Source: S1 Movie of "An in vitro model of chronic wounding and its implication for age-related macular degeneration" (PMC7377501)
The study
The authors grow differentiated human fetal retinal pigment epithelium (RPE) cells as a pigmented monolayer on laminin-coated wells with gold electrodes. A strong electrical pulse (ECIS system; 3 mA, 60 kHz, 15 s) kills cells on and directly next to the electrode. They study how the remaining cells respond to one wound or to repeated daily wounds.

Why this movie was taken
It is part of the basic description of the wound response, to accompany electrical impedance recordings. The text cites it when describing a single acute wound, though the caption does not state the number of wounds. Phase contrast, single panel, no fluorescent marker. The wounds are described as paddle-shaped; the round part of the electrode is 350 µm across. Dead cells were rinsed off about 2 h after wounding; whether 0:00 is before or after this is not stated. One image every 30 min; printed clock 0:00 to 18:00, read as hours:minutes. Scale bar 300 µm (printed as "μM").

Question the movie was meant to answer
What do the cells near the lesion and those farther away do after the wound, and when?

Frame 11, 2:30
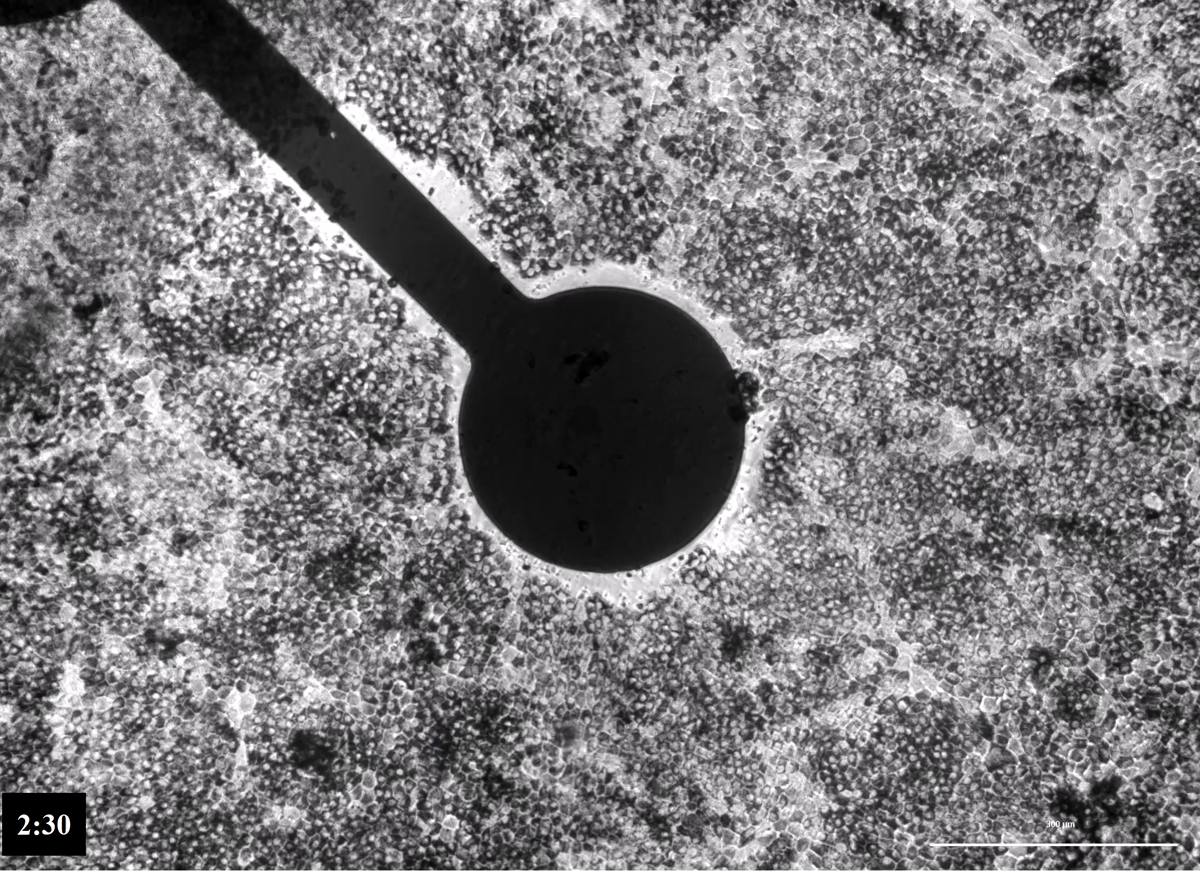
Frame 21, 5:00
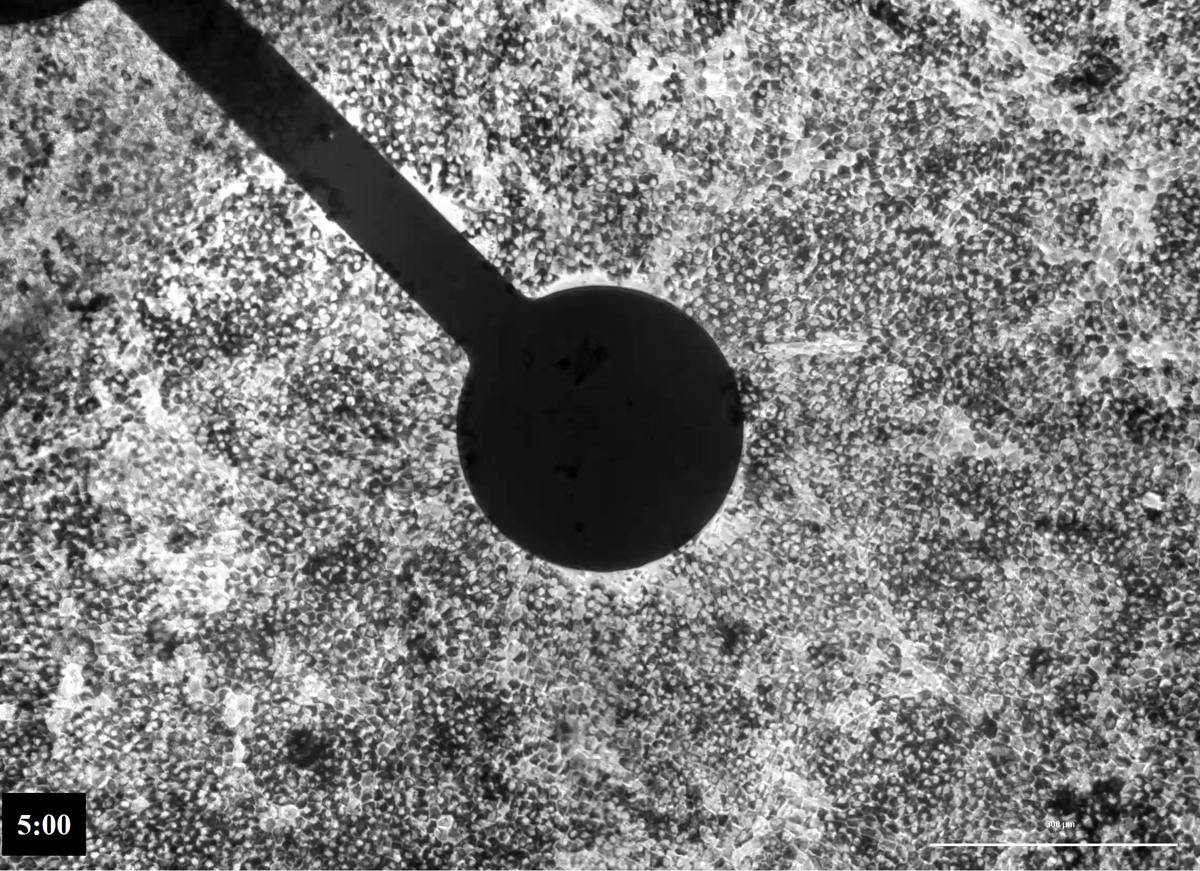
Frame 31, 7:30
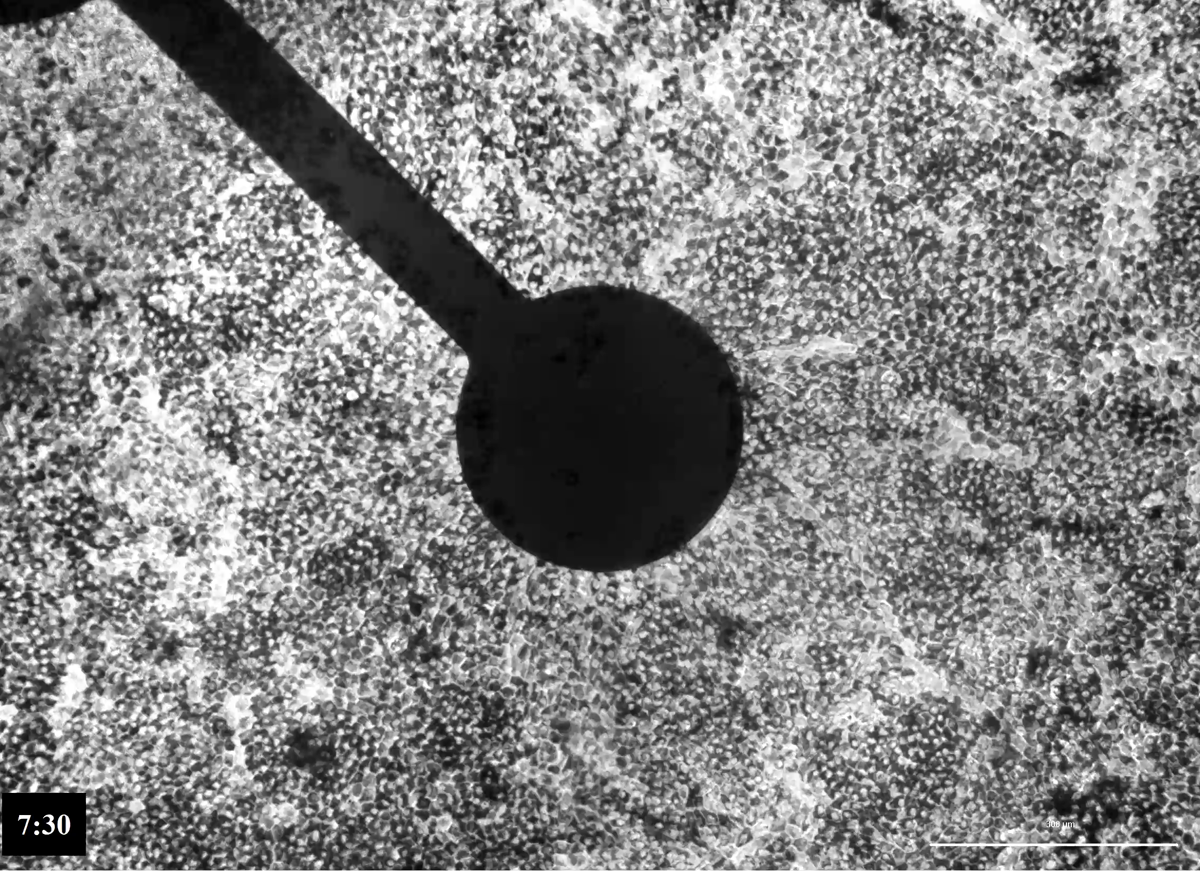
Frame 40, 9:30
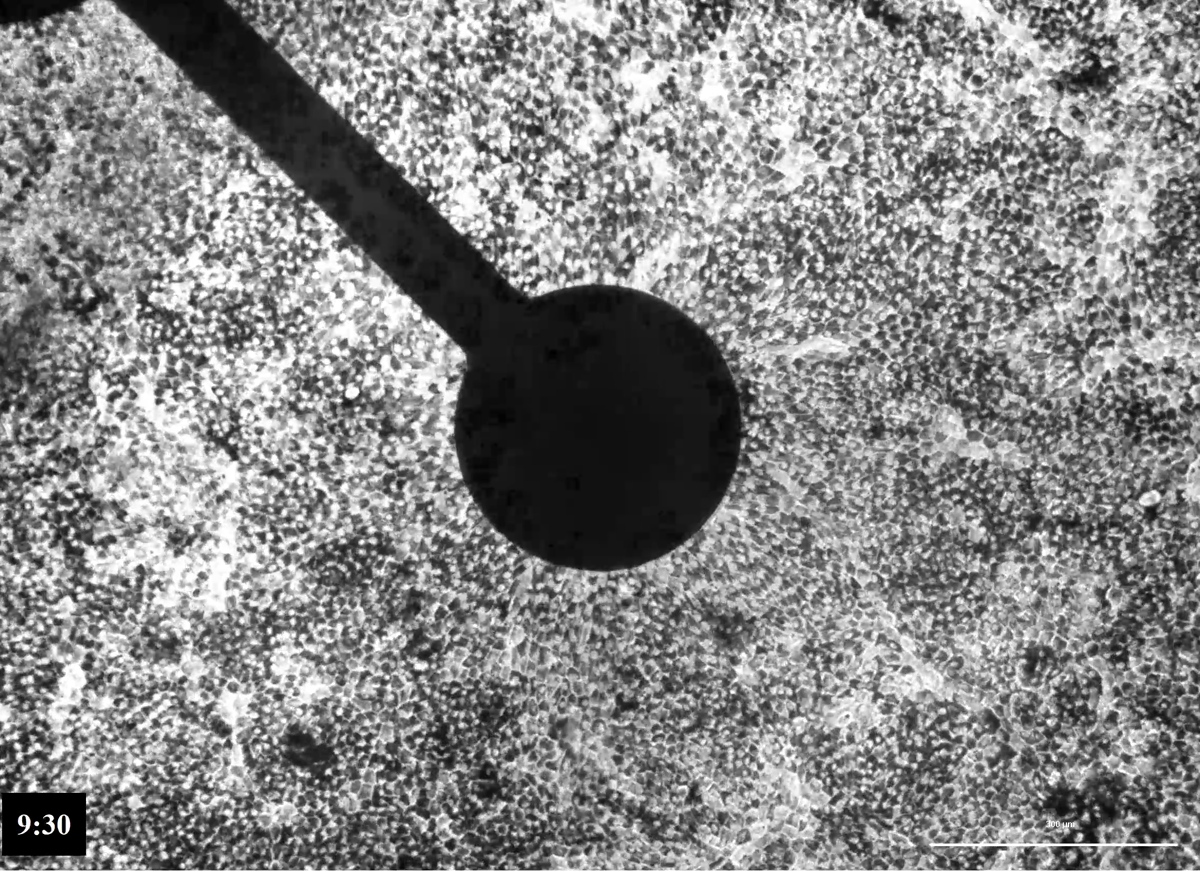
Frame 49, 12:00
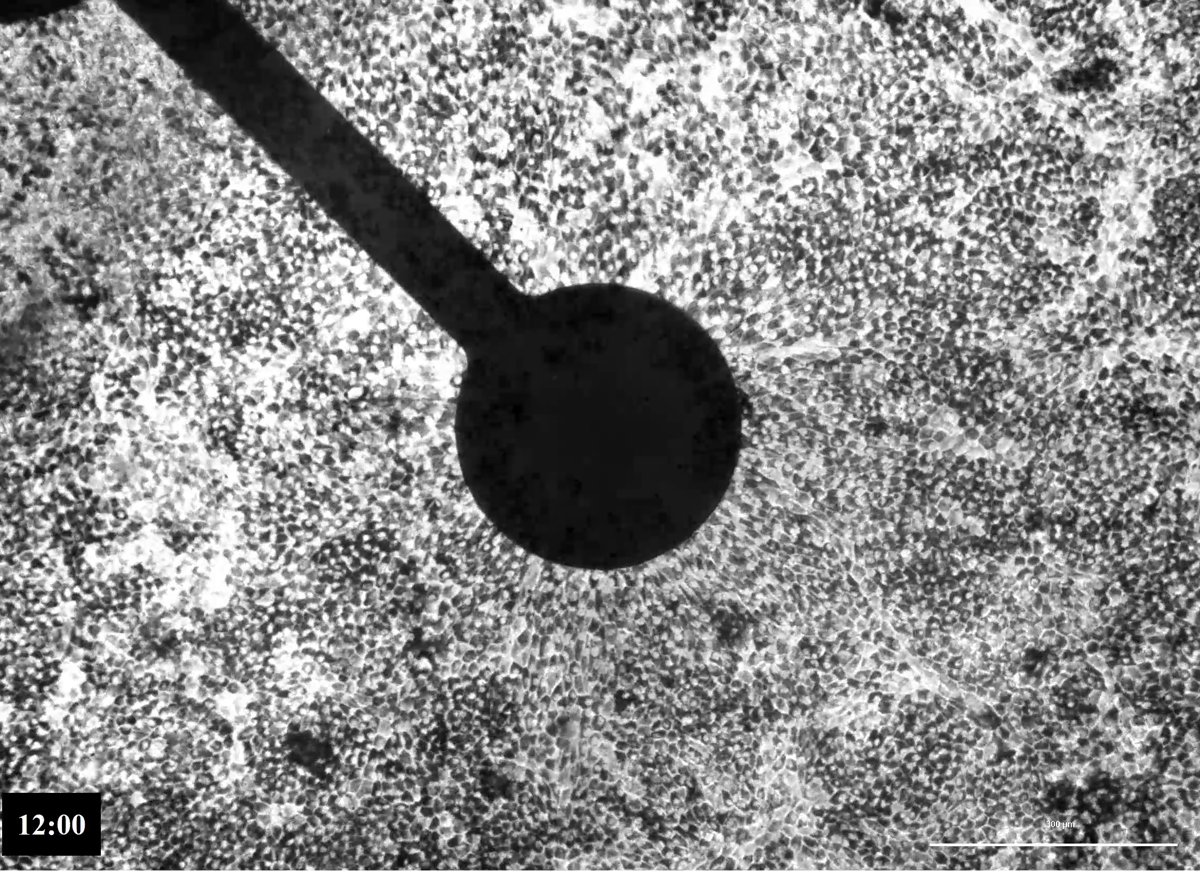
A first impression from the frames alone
Row-by-row recruitment that keeps spreading after the exposed matrix is covered. Inward motion starts later with distance: about 1:00 at 80–110 µm, 3:30 at 140–170 µm and 7:30 at 240–280 µm. The displacement shrinks with distance, to little beyond 300 µm. Similar backward spread of motion is known in other wounded monolayers. Here it occurs in a mature, pigmented, normally static epithelium, and outer rows start only when the visible matrix is already closed, so the hidden gap on the gold probably still drives them. The cause (junctional pulling, a signalling wave, or each row filling freed space) is open, as is why it stops near 300 µm.

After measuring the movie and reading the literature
Wound closure pulls in retinal cells progressively outward
In one filmed wound in a mature human retinal pigment epithelium sheet, cells farther from the hole began moving toward it later and more slowly, out to about 260 µm in six of seven directions, much as an elastic sheet pulled from its edge would.

What cannot be tested comes first: this is one wound, with no second well, no unwounded control movie, and no force or signalling readout. The motion is seen; its cause is inferred.

The pigmented sheet does not move as one, nor does only its edge move. Cells nearest the disc are moving inward at clock 0:00. Cells 140-170 µm from the rim reach half their own peak speed at 3.25-3.75 h, and cells 230-260 µm away at 4.25-5.75 h. Inward movement over 18 h falls from 62 µm near the disc to 12 µm at 230-260 µm. Because onset is scaled to each band's own peak, this is not just slow cells crossing a threshold late, and added shifts of 0.2 px are recovered.

Cells at 200-260 µm start after those at 80-140 µm in 6 of 7 sectors under all three background corrections; 124-140 of 153 windows at 200-260 µm start after the near-cell median. One sector, straight below the disc, goes the other way. Beyond 260 µm the ordering holds in only 3-4 of 7 sectors, so I do not claim a spreading front there. Nor is there a clear stop at 300 µm: cells at 310-380 µm drift inward late, though part may be background.

The gap on the gold need not be guessed. With gain, cells reach the gold rim at about 4-5 h, the centre is clear at 12-14 h, and it is nearly filled by 18 h. Outer cells thus start as bare matrix is closing with most of the gold still open.

A sheet dragged from its edge against friction, with one fitted constant, gives residuals of 0.59-0.70 µm/h, against 0.67-0.75 for a constant-speed front with two constants and 0.99-1.14 without delay. It also wins 6 of 6 held-out tests against the front, narrowly. It underestimates movement at 80-140 µm and starts the outermost bands too late after far-field correction. A simultaneous pattern with a free time course fits closer, with many more parameters. A relay is therefore not needed, but not excluded; MDCK work argues against purely passive stretching.

The paper cites this movie for stationary distal cells. None of its six figures plots motion against distance. Its response letter mentions enlarged cells up to 1000 µm away after 20 wounds, without timing. Delayed recruitment of deep cells is established elsewhere. What remains new is this measurement in one human RPE wound.

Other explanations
1. Active relay (ERK or polarity wave; each row crawls when pulled). For: known in other sheets; extra movement at 80-140 µm. Against: a constant-speed front fits slightly worse with one more constant, but the margin is too small to exclude it, and other relays were not tried. About 25%, possibly alongside stretching.

2. Row-by-row filling of freed space. For: inner bands lead. Against: a continuous speed gradient, no steps. About 5% as a separate cause.

3. Threshold or measurement artefact. For: fixed thresholds exaggerate the delay; far-field correction shrinks the outer delay; ordering fails beyond 260 µm in 3-4 of 7 sectors. Against: peak-scaled onset still delays to 200-260 µm in 6 of 7 sectors under all three corrections; 0.2 px shifts recovered; 2-h-lag PIV gives the same order. About 10% for the whole effect; likely a large part of the timing beyond 230-260 µm.

4. Pushing by division behind the edge. Against: the paper finds EdU mostly within the enclosed wound and unchanged closure with the cell cycle blocked. Very unlikely.

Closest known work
Nearest: PMC7235313 (opened). States that onset of migration is delayed for cells deep in the bulk and is seen as a wave going backward from the edge; models it in an initially stationary sheet. Same: delayed recruitment. Differs: modelling, not RPE.

PMC5990758 (opened): MDCK without proliferation; far cells at zero velocity; backward velocity waves; diffusion-like strain equation. Same framework as my model, but they argue that passive stretching alone does not explain MDCK, a caution for my reading.

PMC4109844 (opened): backward waves of acceleration, stretching and directionality in scratch-wounded tumour and epithelial cells.

PMC3994776 (opened): several rows back stretch toward the wound in fly embryo epidermis.

PMC6069779 (opened): wounded hESC-RPE; cites multiple-row participation and chick RPE stretching to close small wounds (cited papers not opened). No onset against distance in the passages read.

Left as new: only the measurement, in one wound in mature human fetal RPE, of delay and decay out to about 260 µm. My searches found no such measurement in RPE.

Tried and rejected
- First circle fit used a wrong centre; redone.
- Fixed-speed onset thresholds confuse decay with delay.
- Early outward motion of -0.5 to -0.9 µm/h at 120-300 µm not claimed: the far field shows similar common-mode drift and a magnification-like term.
- One front speed not claimed: 40, 58 or 81 µm/h by band onsets, 30, 35 or 40 µm/h by relay fit.
- Ordered delay beyond 260 µm dropped: 3-4 of 7 sectors.
- My first sector count (3 of 5 clear) replaced by seven equal sectors under three corrections.
- My first draft said the response letter held nothing on distal cells; reading it in full showed otherwise.
- Automatic brightness measure of cells on the gold unreliable; gain-adjusted images used.
- One script crashed after its first table, one tracking run returned nothing; redone.
- Figure files not in the sandbox, so Fig 1A could not serve as a measured second well.

